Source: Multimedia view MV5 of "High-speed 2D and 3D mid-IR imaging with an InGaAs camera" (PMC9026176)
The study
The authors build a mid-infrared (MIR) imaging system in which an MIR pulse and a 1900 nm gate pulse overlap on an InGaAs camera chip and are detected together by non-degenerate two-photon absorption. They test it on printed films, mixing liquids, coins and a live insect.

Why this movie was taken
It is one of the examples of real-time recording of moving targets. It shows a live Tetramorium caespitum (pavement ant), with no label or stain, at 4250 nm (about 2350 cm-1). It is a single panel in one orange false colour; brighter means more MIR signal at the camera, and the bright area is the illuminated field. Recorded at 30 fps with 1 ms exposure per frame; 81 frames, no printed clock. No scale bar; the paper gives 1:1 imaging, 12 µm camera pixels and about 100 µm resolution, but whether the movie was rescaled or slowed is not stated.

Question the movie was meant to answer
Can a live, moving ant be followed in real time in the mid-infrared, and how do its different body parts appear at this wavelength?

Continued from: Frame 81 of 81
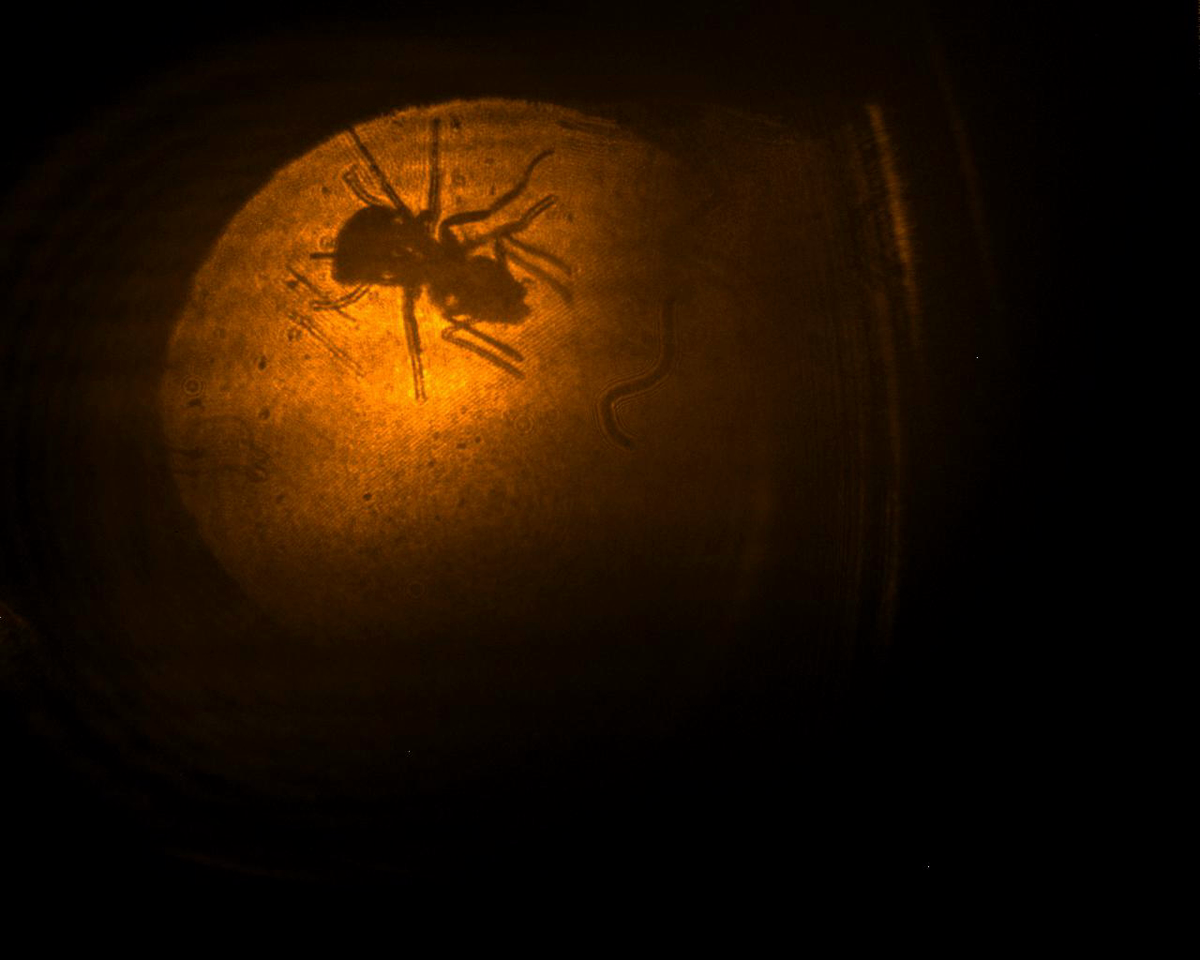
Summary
An ant keeps its antennae, its main touch and odour organs, working by pulling each through a notch-and-spur cleaner on the foreleg of the same side and then cleaning that device with its mouthparts [PMC4632583]. Times assume real-time 30 fps playback. This ant mostly grooms in place. Three times it lays the same antenna across the same planted foreleg, turns or swings its head away so that the antenna's free end shortens to nothing, and lets it spring forward: about 0.2-0.4 s (frames 7-13), 1.4-1.6 s (frames 43-49) and 1.9-2.1 s (frames 58-65). After the first two strokes the foreleg folds back toward the head. Between the first two, it folds its body, blurs its limbs beneath the mesosoma, lunges sideways within one frame interval (frames 27-28) and steps a hind leg backward (frame 34). At 2.4 s both forelegs meet at the front of the head (frame 73), then open, and the ant turns again by 2.67 s. Claws or adhesive pads probably held the fixed feet. No regular walking gait appeared.

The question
Yes for tracking, only partly for body parts. Trunk, gaster, legs and antennae can be followed through bends, steps and whole cleaning strokes (frames 1, 12, 48, 61, 73), although the fastest flicks blur or fall between frames (frames 21, 42) and playback speed is unstated. Body parts differ modestly: signal inside the gaster falls to about a third of its surroundings, often slightly more passes in the head and mesosoma, and legs and antennae look paler (frames 1, 17, 48). Water absorption in thick tissue could explain this, but thickness, cuticle, scattering and overlap are not separated. No internal organ is distinguishable. Each part is imaged twice with one direction of displacement, which multiplies legs and splits the gaster (frames 30, 48). One wavelength cannot reveal composition.

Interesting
1. The trunk turn may power the cleaning stroke. While the foreleg's foot stays planted, the body rotates by about 40° (frames 9-12) and 25° (frames 43-48) as the antenna slides through. Confidence is high for the sliding, moderate for the trunk's role. High-speed views with the waist or neck restrained would test it.

2. All three strokes use the same antenna, while the other is only waved. That antenna may have been fouled or irritated, or this side may simply have come first. Confidence is low from 2.7 s. Longer recordings with one antenna dusted would decide.

3. The spacing of the two images may act as a height gauge: planted feet show the widest spacing, and the gaster's two images close and part (frames 53-61, 75-81) as if it were lifted and lowered. Confidence is moderate, because pitch and roll also matter. A synchronized side view would calibrate it.

